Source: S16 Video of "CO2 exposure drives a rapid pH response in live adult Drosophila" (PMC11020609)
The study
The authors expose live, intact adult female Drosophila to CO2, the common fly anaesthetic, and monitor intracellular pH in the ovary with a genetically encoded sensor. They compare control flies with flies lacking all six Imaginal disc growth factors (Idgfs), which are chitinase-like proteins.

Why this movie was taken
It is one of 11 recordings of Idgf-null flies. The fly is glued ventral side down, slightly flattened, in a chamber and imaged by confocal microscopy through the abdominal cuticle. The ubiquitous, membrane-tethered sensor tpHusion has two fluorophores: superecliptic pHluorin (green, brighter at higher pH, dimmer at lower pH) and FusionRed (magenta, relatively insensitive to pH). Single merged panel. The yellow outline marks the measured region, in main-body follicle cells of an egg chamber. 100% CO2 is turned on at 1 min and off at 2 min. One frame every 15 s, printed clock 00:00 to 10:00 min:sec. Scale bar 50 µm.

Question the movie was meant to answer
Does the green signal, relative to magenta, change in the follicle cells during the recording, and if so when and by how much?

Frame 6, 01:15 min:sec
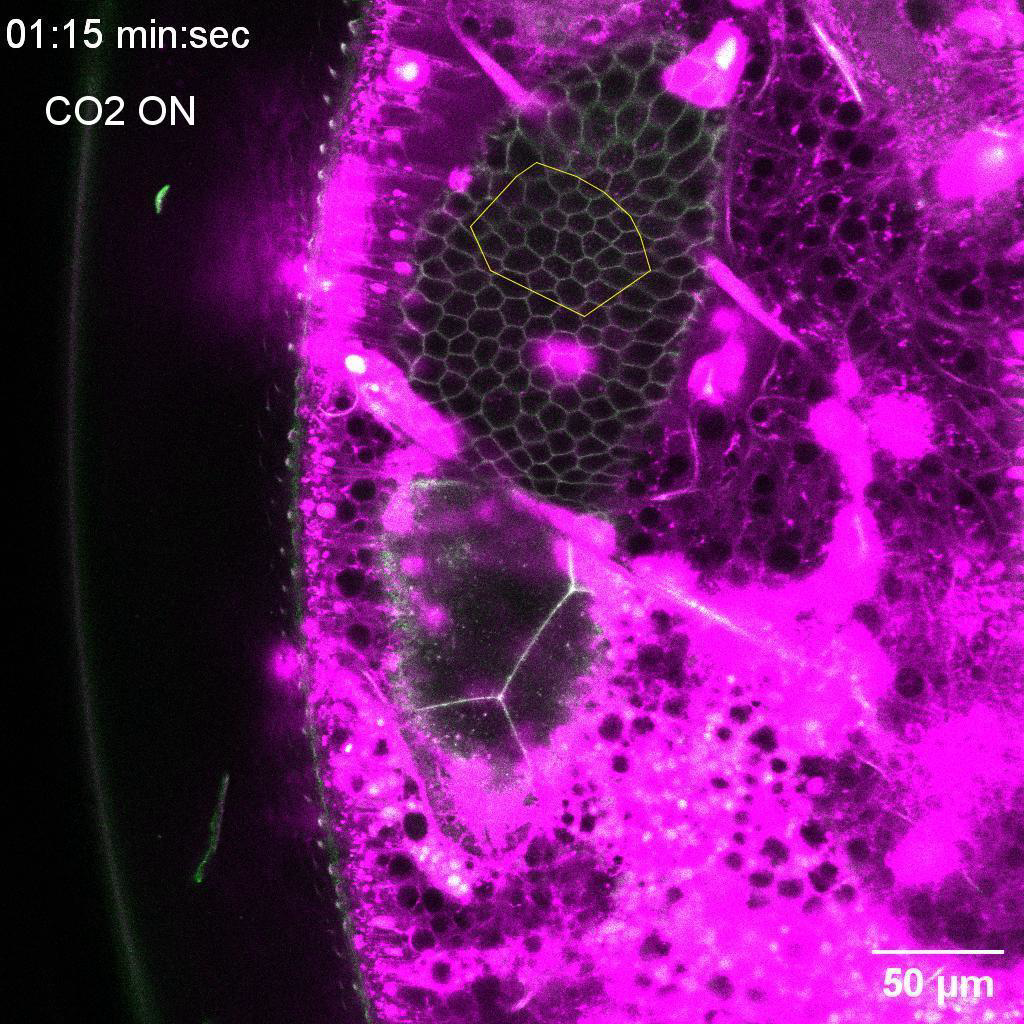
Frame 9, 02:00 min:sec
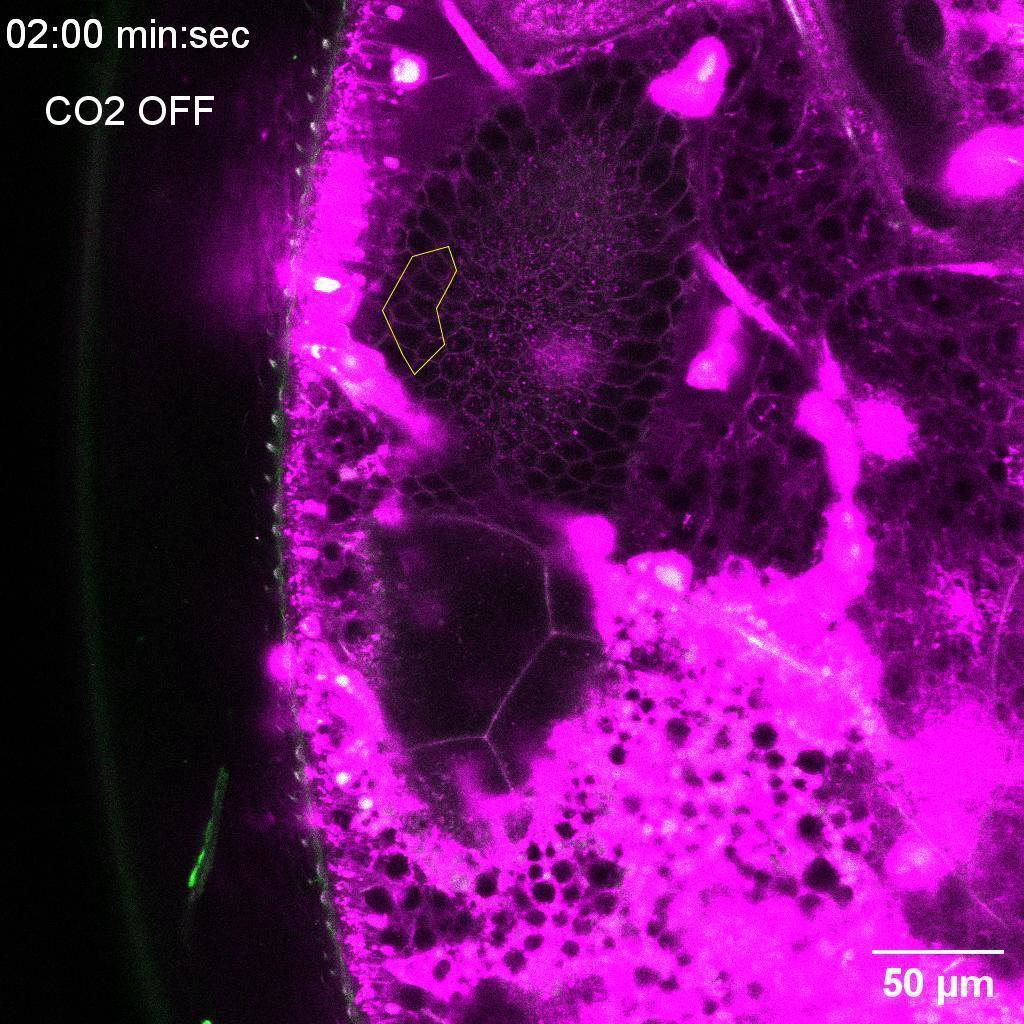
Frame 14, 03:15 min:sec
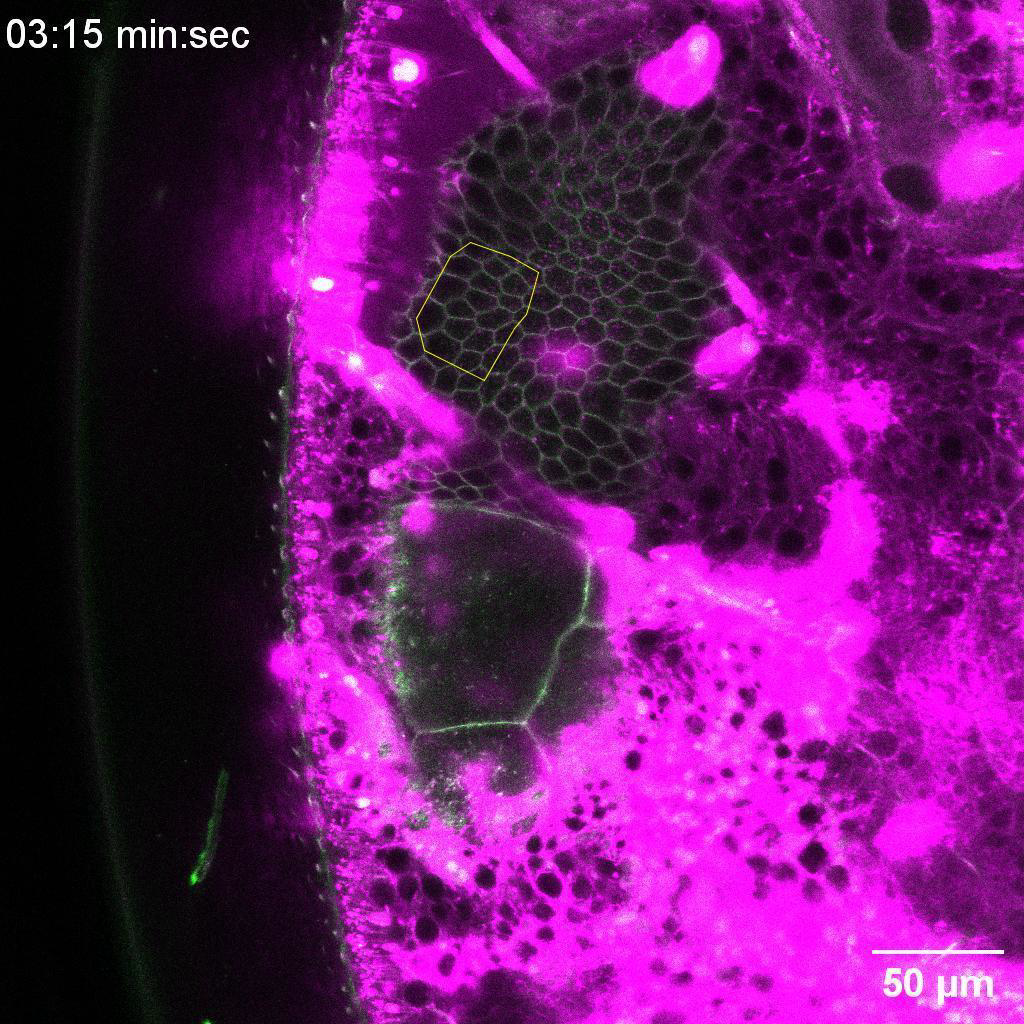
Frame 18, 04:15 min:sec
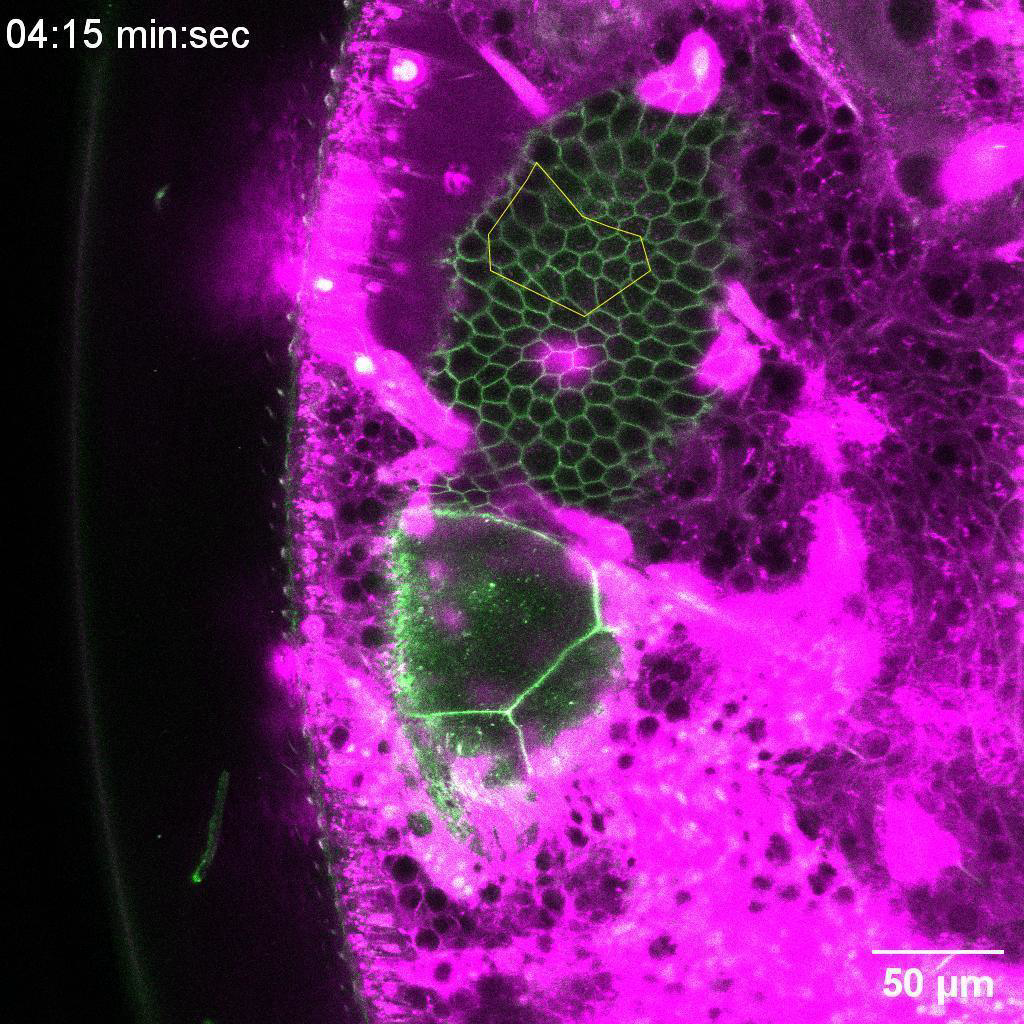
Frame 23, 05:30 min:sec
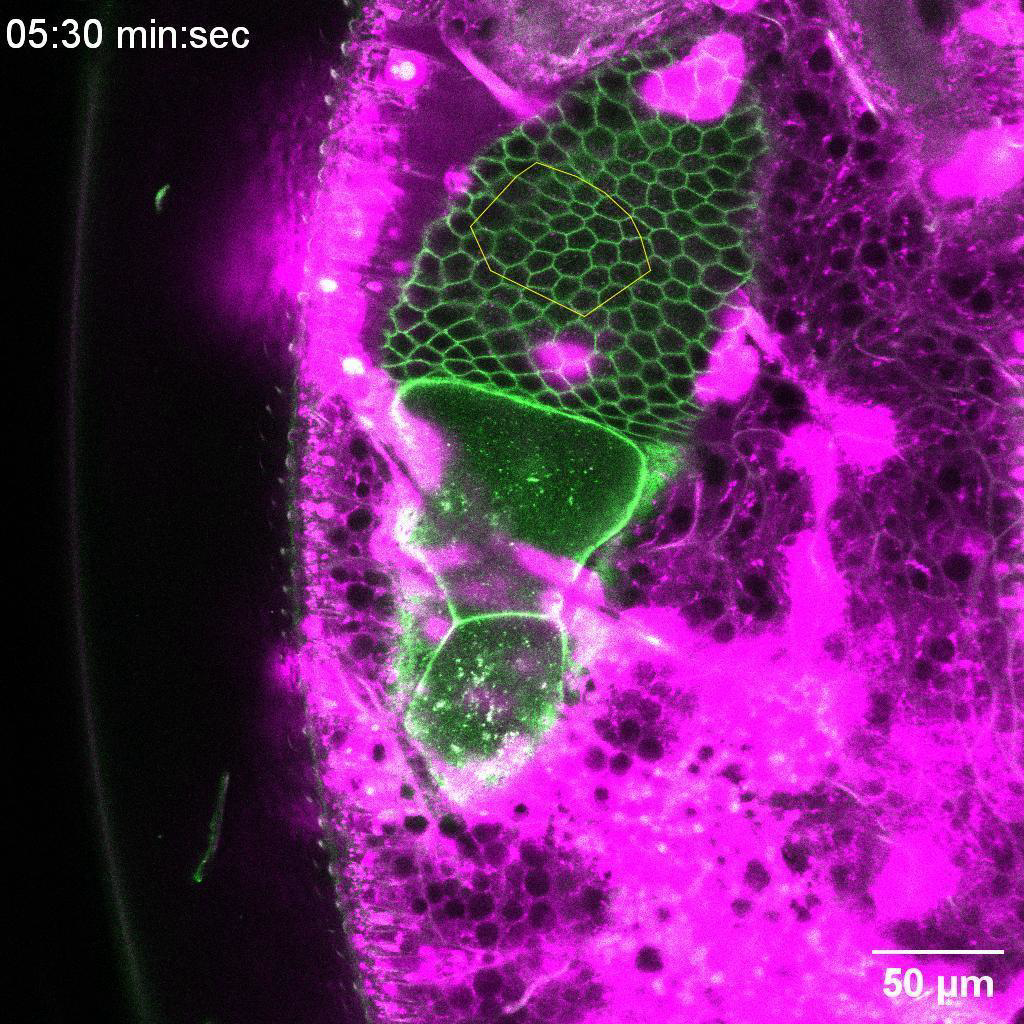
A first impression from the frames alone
Recovery from CO2 acidification may be faster without the Idgfs. Seen here: border pHluorin is at its minimum at 02:00, slightly up at 02:15, about half its starting level by 03:15 and back to its pre-CO2 level by about 05:00. FusionRed is nearly level during the fall and most of the rise. My earlier measurements put half-recovery of the ratio at 02:45-03:30 in three Idgf-null recordings, including this one, and at 04:00-05:00 in three controls. Inference: if the difference holds, loss of secreted chitinase-like proteins could ease gas or acid exchange (altered tracheal lining, eggshell matrix or hemolymph) or raise acid extrusion. One fly cannot show a genotype effect. Gas clearance, mounting and movement may differ between flies.

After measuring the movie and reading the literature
Flies lacking Idgfs recover faster from CO2 acidification
After a one-minute burst of CO2, the ovary cells of flies lacking six chitinase-like proteins regained normal acidity sooner than control cells in the six recordings measured here, which is what the source paper itself reports for 22 flies.

Not tested here: chamber CO2, rescue, matched background, or all 22 movies blind. The cause of the difference is therefore open.

What is seen is simple. During the CO2 pulse the pH-sensitive green signal in this fly's follicle cells collapses and then returns. In the authors' outline it falls from 62.5 to 14.6 grey levels, is 55% of its start at 03:15 and 101% at 05:00, while mean FusionRed stays within about 10%. Border FusionRed does dip to about 0.7, the outline moves, and focus shifts, but fixed boxes give the same recovery.

I measured two more Idgf-null movies and three controls. The ratio first regains 1.0 at 3.97-4.76 min in 3 of 3 nulls and 5.98-7.24 min in 3 of 3 controls. The climb from 20% to 80% takes 0.83-1.71 versus 2.19-2.65 min, and this order holds for green alone, for cell borders and when each trace is scaled to its own plateau. A late valve would shift the curve, not stretch it.

Some measurements go the other way. Half-times are 2.91-3.40 versus 3.47-4.08 min and overlap when borders are weighted; controls at 04:00-05:00, as first reported, are not reproduced by the ROI mean. The S2 null dips after recovering, so its sustained return (7.20 min) is later than two controls. Small sub-boxes in S1 and S9 overlap the nulls. Nulls also start slightly earlier, by 0.12-0.21 min, so a small clearance difference is possible.

The paper already reports this. Its Results give 3.2 versus 4.7 min, p=0.0029, for 11 flies each, and Fig 2C, 2C' and 2D plot it from these videos. Dots read by eye from Fig 2D return the same means and p value; a rank test gives 0.006, and leaving out any three nulls never exceeds 0.034. Four of 11 nulls still lie at or above the fastest control.

The authors suggest carbonic anhydrases, transporters and channels and say any role of Idgfs is unknown; reviewers raised the puzzle. The first reader's trachea, eggshell or hemolymph idea is inference. Idgf knockdown disturbs cuticle matrix, and nurse cells track follicle cells in 3 of 3 nulls, but not in the 2 controls measurable, so this is not evidence for it.

Verdict: real in direction in 6 of 6 movies, and the main comparison of the source paper; the only addition is a re-analysis.

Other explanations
1. Genetic background or other stock differences. For: control is y w; tpHusion, null is w1118 with several deletions, no rescue reported. Against: nothing in the movies. About 0.25.
2. Gas clearance, mounting, spiracle state or session. For: the paper says recovery time includes chamber clearance; manual switch; passive outlet (Fig 1C); 20% times are also earlier in 3 of 3 nulls, by 0.12-0.21 min, so some clearance or timing difference is possible; nurse cells follow follicle cells in 3 of 3 nulls (ratio half 3.29 v 3.20, 3.18 v 2.94, 3.66 v 3.37). Against: a fixed delay cannot explain a 20-80% rise about twice as long in controls; initial fall alike in Fig 2C'. Germline and follicle times do not agree in the two controls measurable (S1 3.99 v 3.40, S9 3.54 v 4.11), so the whole-animal hint holds in only 3 of 5 movies and is crude. About 0.15.
3. Measurement artefact (bleaching, focus, ROI, 8-bit merge). For: FusionRed falls to about 0.67 in S5 and S9, and ratios end at 1.2-1.3 in four of six movies (S16, S19, S5, S9), so return to 1.0 depends on FusionRed drift. Against: green alone, and scaling to own plateau, keep the 3 v 3 order of the 20-80% rise. About 0.05.
4. Chance: about 0.05.

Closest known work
PMC11020609 (source, opened): the same finding in the same videos; what is left as new is only a re-analysis (20-80% rise time, green alone, fixed boxes) in 6 of its 22 movies. PMC7021318 (opened, passages): makes and validates tpHusion, including ovaries; no Idgf comparison in the passages read. PMC4738247 (opened, passages): Idgf knockdown disturbs chitin matrix and cuticle, which makes a barrier idea conceivable; no pH or CO2 in the passages read. PMC7341674 (abstract only): pH sensors and ion-exchange RNAi in follicle cells. Sustar et al., Genetics 2023 (cited in the source) was not found by search and not opened; known only as the source describes it: CO2 worsens dorsal appendage defects in Idgf-null flies.

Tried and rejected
Moving ROI as cause: rejected for S16 by fixed box and nine sub-boxes. Background offset: rejected. FusionRed drift as cause: rejected for the 20-80% rise (green alone, own plateau). Fixed delay in CO2-off: not enough. Low-resolution scans as cause of the group result: rejected by leave-three-out. Ovary movement as a marker: in all six movies frames become more alike late in the pulse, no clear genotype split afterwards. Sustained return to 1.0 as a measure: fails for S2. Half-time as a clean separator: fails in the border ratio. Four further folders in /data (other3, 4, 13, 14) were not opened by me in this session and were left unused.

